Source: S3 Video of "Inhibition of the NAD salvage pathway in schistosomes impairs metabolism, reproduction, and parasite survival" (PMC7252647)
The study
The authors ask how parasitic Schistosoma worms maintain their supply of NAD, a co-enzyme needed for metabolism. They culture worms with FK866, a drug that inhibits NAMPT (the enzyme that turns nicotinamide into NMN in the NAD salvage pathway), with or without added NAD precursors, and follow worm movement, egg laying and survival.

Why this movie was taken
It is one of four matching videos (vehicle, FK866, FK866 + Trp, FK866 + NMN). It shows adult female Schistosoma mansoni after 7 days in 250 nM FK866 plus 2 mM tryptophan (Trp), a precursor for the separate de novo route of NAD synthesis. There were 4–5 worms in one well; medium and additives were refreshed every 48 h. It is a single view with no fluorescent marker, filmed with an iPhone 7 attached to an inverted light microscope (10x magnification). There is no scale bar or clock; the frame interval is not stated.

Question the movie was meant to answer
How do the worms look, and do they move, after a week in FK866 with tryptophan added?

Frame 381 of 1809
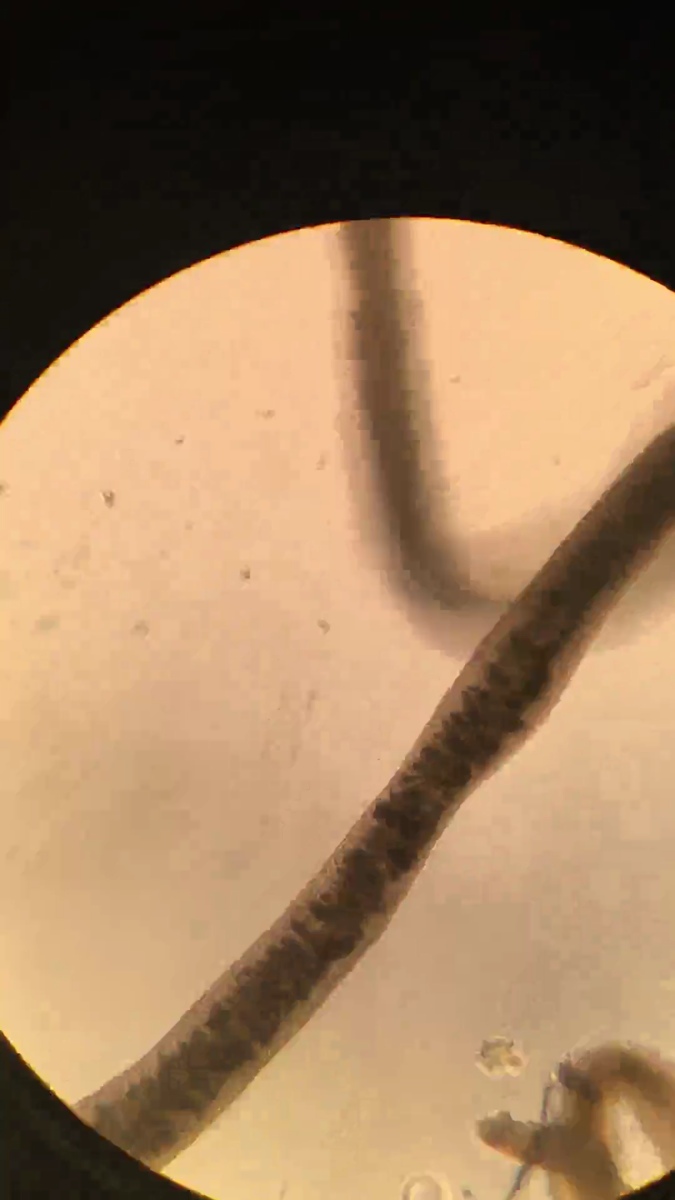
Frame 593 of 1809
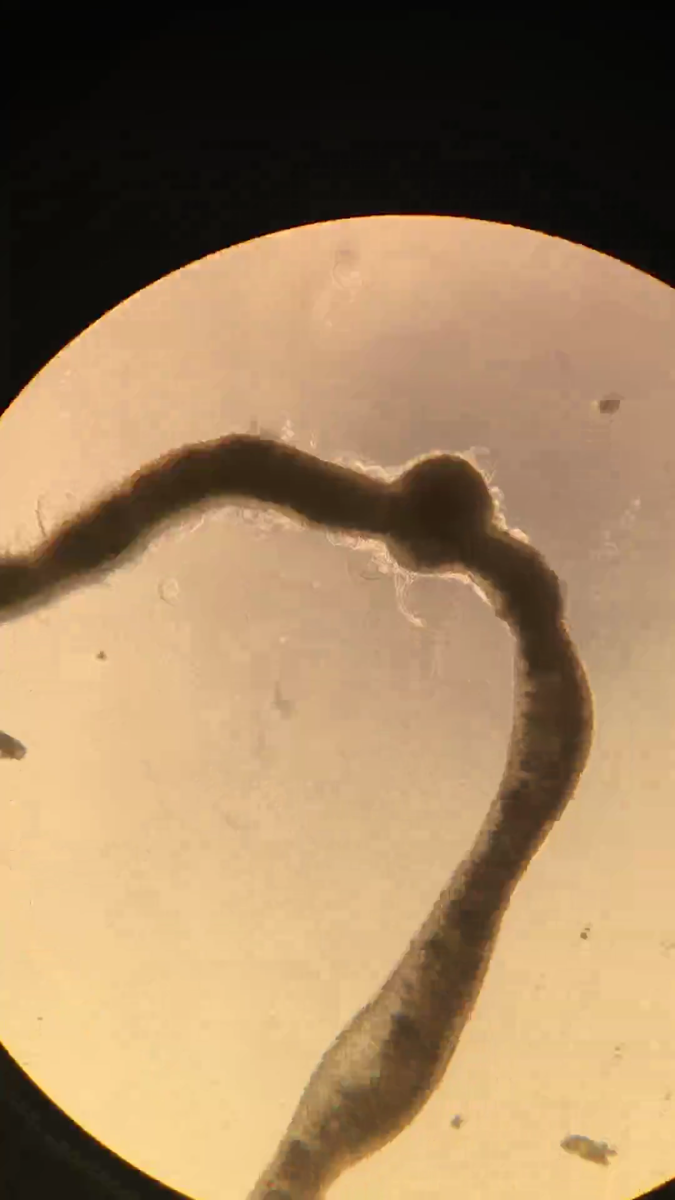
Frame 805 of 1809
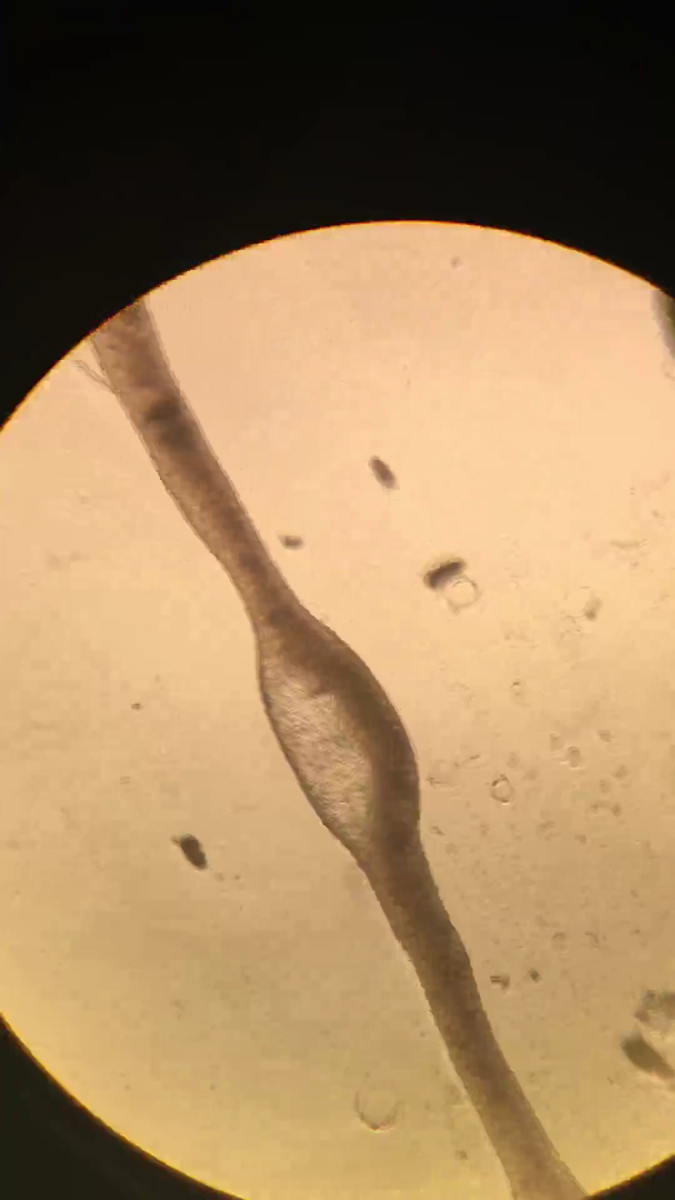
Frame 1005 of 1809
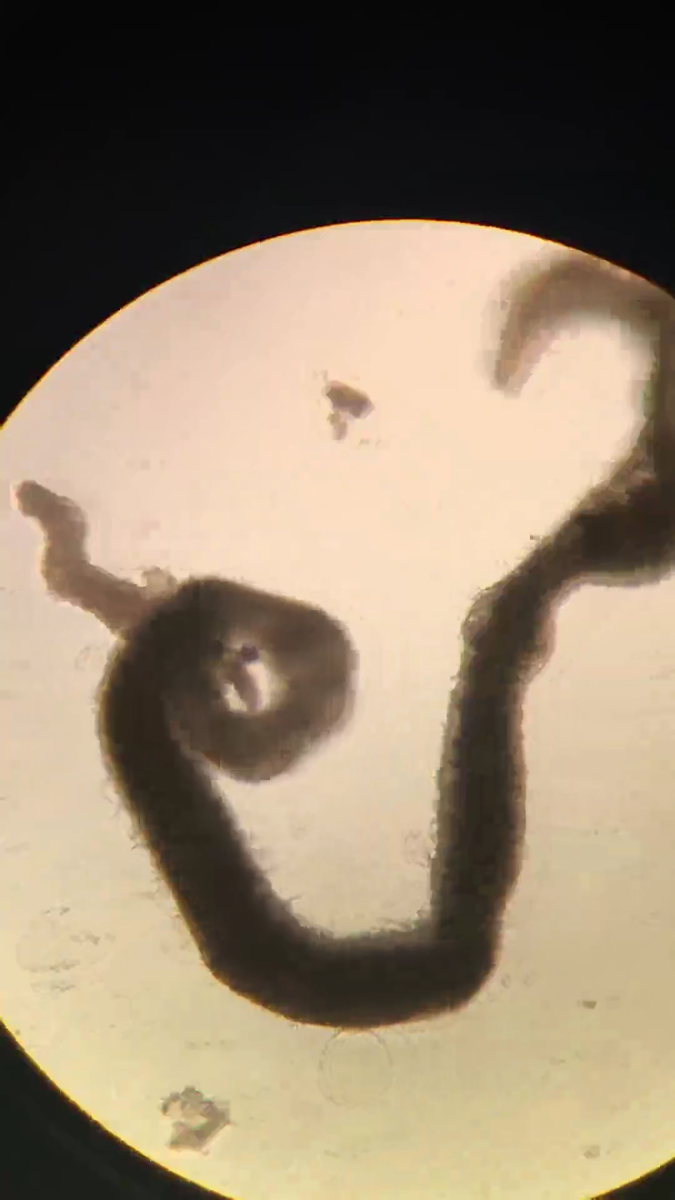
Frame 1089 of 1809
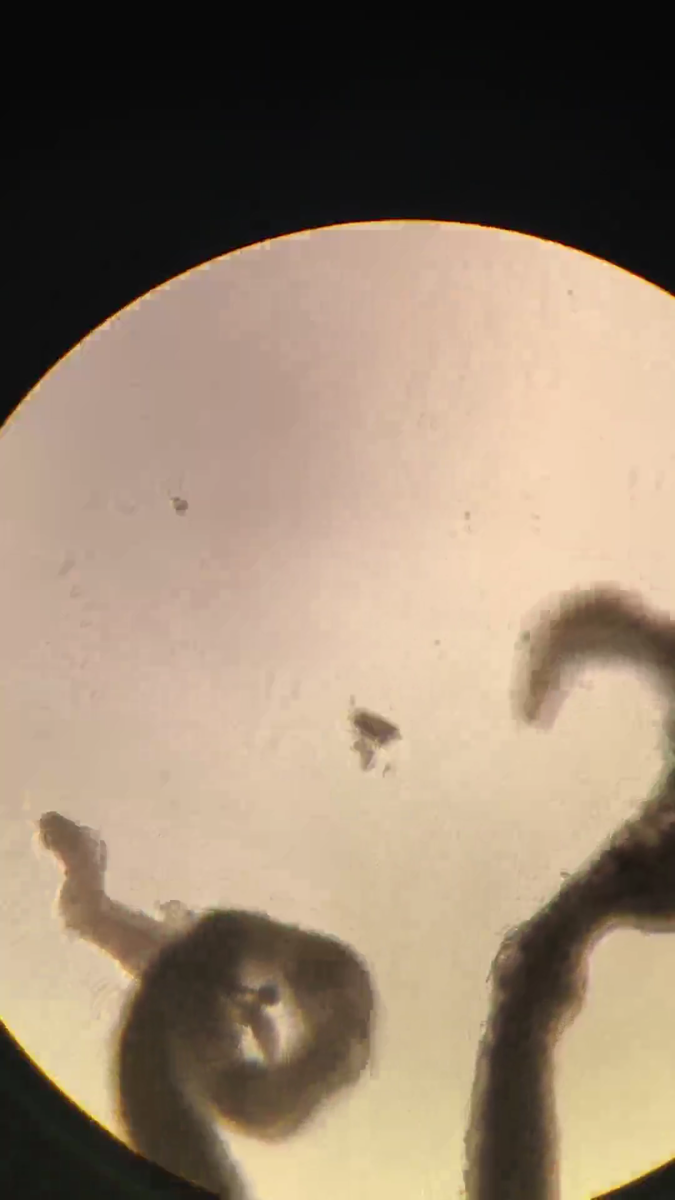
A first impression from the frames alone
Three separate pale pockets form on the same flank of one worm. Seen: three swellings follow one another along one body. Each has a clear pocket on one side and a continuous dark strip on the other. In the successive views (frames 630-679, 727-824, 824-921) the pocket lies on the same flank each time. The largest has a sharp, continuous edge and fine cross-striations, and no pocket travels. Known: a female has one ovary, and her gut splits in front and rejoins behind it. Inference: this looks like repeated, lateralised fluid accumulation inside an intact outer wall. It could be a dilated stretch of caecum or excretory canal, or separation of body wall from parenchyma. The striations could be muscle fibres of the wall seen against clear fluid. Failed ion and volume control is one possible cause. The background does not predict serial pockets on one side.

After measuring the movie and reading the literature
Three clear, one-sided swellings on a drugged worm
In 1 of the 4-5 female blood flukes in one well, after a week without their main route for making NAD, the body carried three clear swellings, each opposite a dark strip that is probably the gut; none of three matching movies shows this, but drug-induced swellings along the body are already known in schistosomes.

What cannot be tested should be said first. This is one phone movie of one well. There are no sections, markers or rotated views, so the swollen compartment, whether it is sealed, and the cause all remain unknown.

What is seen is solid. One female of the four or five in the well, after a week in FK866 plus tryptophan, carries three clear swellings in a row. Stitching the pan and straightening the worm places them roughly 1,000 and 490 pixels apart. The first two double the body's width (about 120-127 against 55-65 pixels); the third is similar but debris touches its outline. In each, light passes better on one flank while a dark strip, presumably the gut, runs past on the other. The largest keeps its size at frames 765-861, so it is not a peristaltic wave.

The normal look-alike is the ovary. In vehicle and NMN worms it also makes a pale oval on one flank with the gut bowed away. But there is one per worm, it widens the body only 1.1-1.2 times, and it is granular and darker than the largest pocket. It cannot explain all three, though it could explain the one nearest the wall, since the head end is not settled.

The shared flank is weaker evidence than first claimed. A mild bias to the same side continues through part of the stretch between the first two swellings, as an off-centre gut would give, though other stretches show no bias. An intact wall is supported for two pockets; the third looks frayed in two frames.

None of three other movies shows such pockets. Their absence in vehicle and NMN fits drug damage. Their absence in FK866 alone, which shows diffuse swelling and fraying instead, counts against a regular effect. Tryptophan gives no rescue in the paper's Fig 3, so it is unlikely to be the cause.

The best reading is local fluid accumulation beside the gut in a failing worm, whose coiled region may still creep. The paper reports vacuolization and membrane damage after FK866, with sections of males, though one vehicle section also has clear spaces along a flank. Bulges and swellings along dying adults are already described for imatinib. What is left as new is the clear, one-sided form in a single worm. I rate it a striking single case of a known kind of damage.

Sections of females with gut and protonephridial markers, and pocket counts per worm across the four treatments, would decide it.

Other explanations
1. Ovary (about 5% for all three; about 20% that P3 alone is the ovary or its remnant). For: in vehicle and NMN worms the ovary is a pale oval on one flank with the dark gut bowed to the other, and P3 lies about 600 px or more from the wall end, near the vehicle ovary-to-head distance of about 720 px. Against: a female has one ovary (established); the control ovary widens the body only 1.1-1.2x (76-78 vs 66-70 px), passes only 0.56-0.64 of the light and is granular; P1 is about 2,000 px from the wall end. The control P1 comparison is less clean, as P1's 0.65 is close to the ovary's 0.64.
2. Dilated gut segment or side branch, or excretory canal (about 25%). For: imatinib gives bulges and swellings with gastrodermis detachment. Against: the dark strip is not itself widened beside the pockets. Not excluded.
3. Dilated, egg-free uterus (about 5%). Needs the wall end to be the head; no ventral sucker is visible before the wall, and the three pockets span more than the whole anterior of a control worm.
4. Muscular constriction between relaxed stretches, twist or flattening (about 7%). Against: constant P2 width and clearing on one side only.
5. Optical or stitching artefact (under 3%). The pockets are seen in raw frames, and P2 and P3 also on the return pan after frame 921; P1 was seen on one pass only.

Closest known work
PMC4055459 (passages opened) is the nearest: it summarises earlier work in which imatinib caused 'bulges and swellings along the body' of adult S. mansoni, dose- and time-dependent, with gastrodermis detachment and death. Same: multiple swellings along a dying adult in culture. Left as new: the clear, one-sided form, and the setting of NAMPT inhibition, in one worm.
PMC7252647 (source, opened): vacuolization and tegument loss under FK866, scored in males, not gross focal pockets.
PMC3283563 (passages opened): females shrink and lose vitellarial mass in culture; may explain a paler, thinner worm; no swelling in the passages read.
PMC7271449 (opened by word search): no match.
PMC2862721, SmAQP as lactate transporter (abstract opening only): a lead, not a test.

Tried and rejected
Phase correlation failed on a library argument and was replaced by plain cross-correlation. A first motion script failed and was rerun. The profile beyond about 2200 px follows the meniscus and was dropped, as were width spikes at 730-810, 1790, 1840 and 1900 px where debris touches the outline. P2 widths at frames 933 and 945 (18-54 px) were rejected because the pocket is at the field edge. Control widths of 100-130 px were ignored where another worm or eggs touch. Head-tail polarity was not settled: the coiled end has a stub that could be a head, and the other end is hidden at the wall.

